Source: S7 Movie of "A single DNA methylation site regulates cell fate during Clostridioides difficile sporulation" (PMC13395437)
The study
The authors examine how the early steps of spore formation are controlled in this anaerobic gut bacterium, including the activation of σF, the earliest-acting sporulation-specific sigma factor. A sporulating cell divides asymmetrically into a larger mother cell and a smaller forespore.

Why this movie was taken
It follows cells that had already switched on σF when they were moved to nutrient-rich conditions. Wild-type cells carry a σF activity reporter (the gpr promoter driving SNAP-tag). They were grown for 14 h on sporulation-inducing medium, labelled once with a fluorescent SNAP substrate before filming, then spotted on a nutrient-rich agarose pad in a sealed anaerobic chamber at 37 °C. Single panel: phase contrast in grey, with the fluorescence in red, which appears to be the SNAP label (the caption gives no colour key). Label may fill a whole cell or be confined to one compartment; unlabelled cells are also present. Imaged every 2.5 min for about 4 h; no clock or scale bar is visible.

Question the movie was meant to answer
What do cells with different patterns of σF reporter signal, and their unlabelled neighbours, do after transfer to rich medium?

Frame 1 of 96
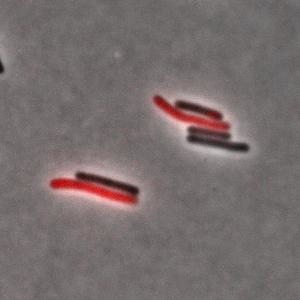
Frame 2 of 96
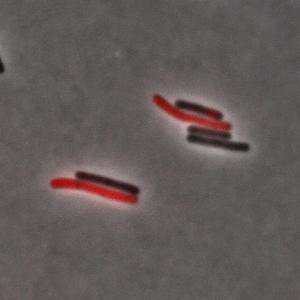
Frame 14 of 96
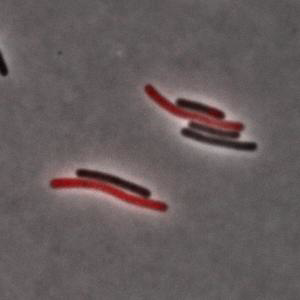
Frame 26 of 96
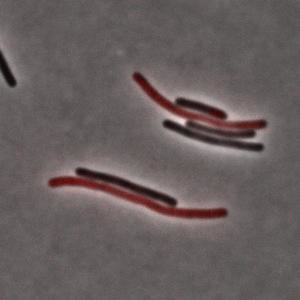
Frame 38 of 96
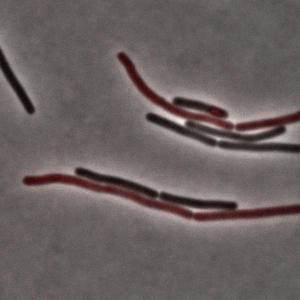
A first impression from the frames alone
Whole-cell σF activity is reversible, while the apparently septated cell continues to a phase-bright forespore in the same rich medium. Seen: both uniformly labelled rods elongate, divide and found lineages. The short rod, lying against one of them, barely lengthens and its labelled compartment becomes phase-bright. The two outcomes occur in the same medium and, in the larger group, in the same micro-neighbourhood, so local nutrients alone cannot explain the difference. In Bacillus subtilis, σF is normally tied to the forespore after polar septation. Inference: commitment lies at or after septation, or with confinement of σF, rather than at σF activation. The sporulating cell may simply have been further along.

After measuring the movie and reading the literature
Early spore-makers regrow; partitioned ones do not
After return to rich food, the three bacteria that had switched on the early spore programme throughout the whole cell grew and divided, while the four with it confined to one end barely lengthened and two of those made a bright spore-like body, which is what the authors made these movies to show.

A cell that starts making a spore must at some point lose the option of turning back. This movie asks where that point lies in C. difficile. What it cannot test comes first: no septum is visible, and the label was given once, so it reports past rather than present sigma-F activity.

The observation holds. In S7 both uniformly labelled rods grow and divide. The upper one lengthened 1.65-fold in 65 min, close to two growing neighbours (1.71, 1.75), while the end-labelled rod lengthened 1.13-fold. Its label stays at that end, which turns phase-bright from about frame 38-44. These cells touch, so local nutrients do not explain the difference. With S8 the counts are 3 of 3 whole-cell cells growing and 4 of 4 end-labelled cells stalled. Two measurements go against a clean story: stalled cells still lengthen slowly (S8, 1.24-1.29-fold in 185 min), and only 2 of 4 become phase-bright.

The reader placed commitment at or after septation, or with confinement of sigma-F. The direction is right, but this movie cannot choose. In the sigF mutant movie, one cell with a clear polar septum elongates and divides, so a septum alone is not enough; other septated cells there lyse. In the sigE mutant movie, septated cells stay short among growing neighbours, so the block does not seem to need sigma-E. Whether the whole-cell cells were undivided rests on the authors' membrane stain, and label specificity on their mutants. 'Reversible activity' is not shown; regained growth is.

The paper says all this. The text states the conclusion, Fig 6a shows this very field with arrows on the lower founder and the polar rod, Fig 6b adds that whole-cell cells do not switch on sigma-E, and S12 Fig shows the mutants. In B. subtilis, exit before both sigma factors are active is in print; an earlier C. difficile study saw sigma-F only in forespores. Nothing of the handed finding is new.

One loose end lies outside it. In S8, two of three end-labelled cells develop swollen, dark ends and stay dark to frame 96. Fig 6a stops at 135 min, and the words I searched for are absent from the text. These cells have stopped growing without visibly finishing a spore. But they are two touching cells, other wild-type forespores brighten only late, and imaging damage is untested. Counting phase-bright outcomes among many end-labelled cells, with an unilluminated control, would settle it.

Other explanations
(1) The polar cell was merely further along, with commitment at some later step: cannot be excluded from 4 polar cells without stage markers; the stalled sigE- cells argue against a step after sigma-E. ~10%. 
(2) Septation alone commits: against, one traced septated sigF- cell grows and divides, and S12 Fig shows the same. <3%. 
(3) Nonspecific whole-cell label: against, blank delta-spo0A and a second promoter blank in delta-spo0A and delta-spoIIE. I ran no such control. <2%. 
(4) Reporter leaked from a forespore with retracted septum: against, whole-cell signal persists in delta-spoIIP delta-spoIID. <3%. 
(5) Local nutrients: against, growing and stalled cells touch. <1%.

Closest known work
PMC13395437, the source (passages opened): same finding on the same cells; nothing of the handed finding is left as new. 
PMC5104909 (passages opened): B. subtilis can leave sporulation before both sigma factors are active, and forespores of cells lacking sigma-F regrow in rich medium; cites Parker 1996, Dworkin & Losick 2005, Narula 2012 (not opened). Same: exit is possible before sigma factor activation; differs: species, no growing cells with whole-cell sigma-F. 
PMC3789829 (passages opened): C. difficile SNAP reporters, sigma-F confined to the forespore, no predivisional activity; no return-to-growth test. 
PMC4605598 (passages opened): C. difficile spoIIQ/spoIIIA mutants with failed engulfment and collapsing forespores; bears only on the abnormal S8 forespores, which are wild type. 
PMC4982068, PMC6221140, PMC11270862: search openings only.

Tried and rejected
Label conservation during founder growth: rejected, S7 paths strayed (red CV 0.45-0.67). Distance-transform widths in S8: contaminated by touching cells; replaced by free-side profiles. Onset of brightness from a check: rejected, sampling radius changes at frame 57. Faint red in the dim neighbour and in the mother part of the polar rod: not separable from bleed. Growth-rate cost of whole-cell sigma-F: doubling estimates overlap (whole-cell 69-90, unlabelled 81-120 min), no claim.

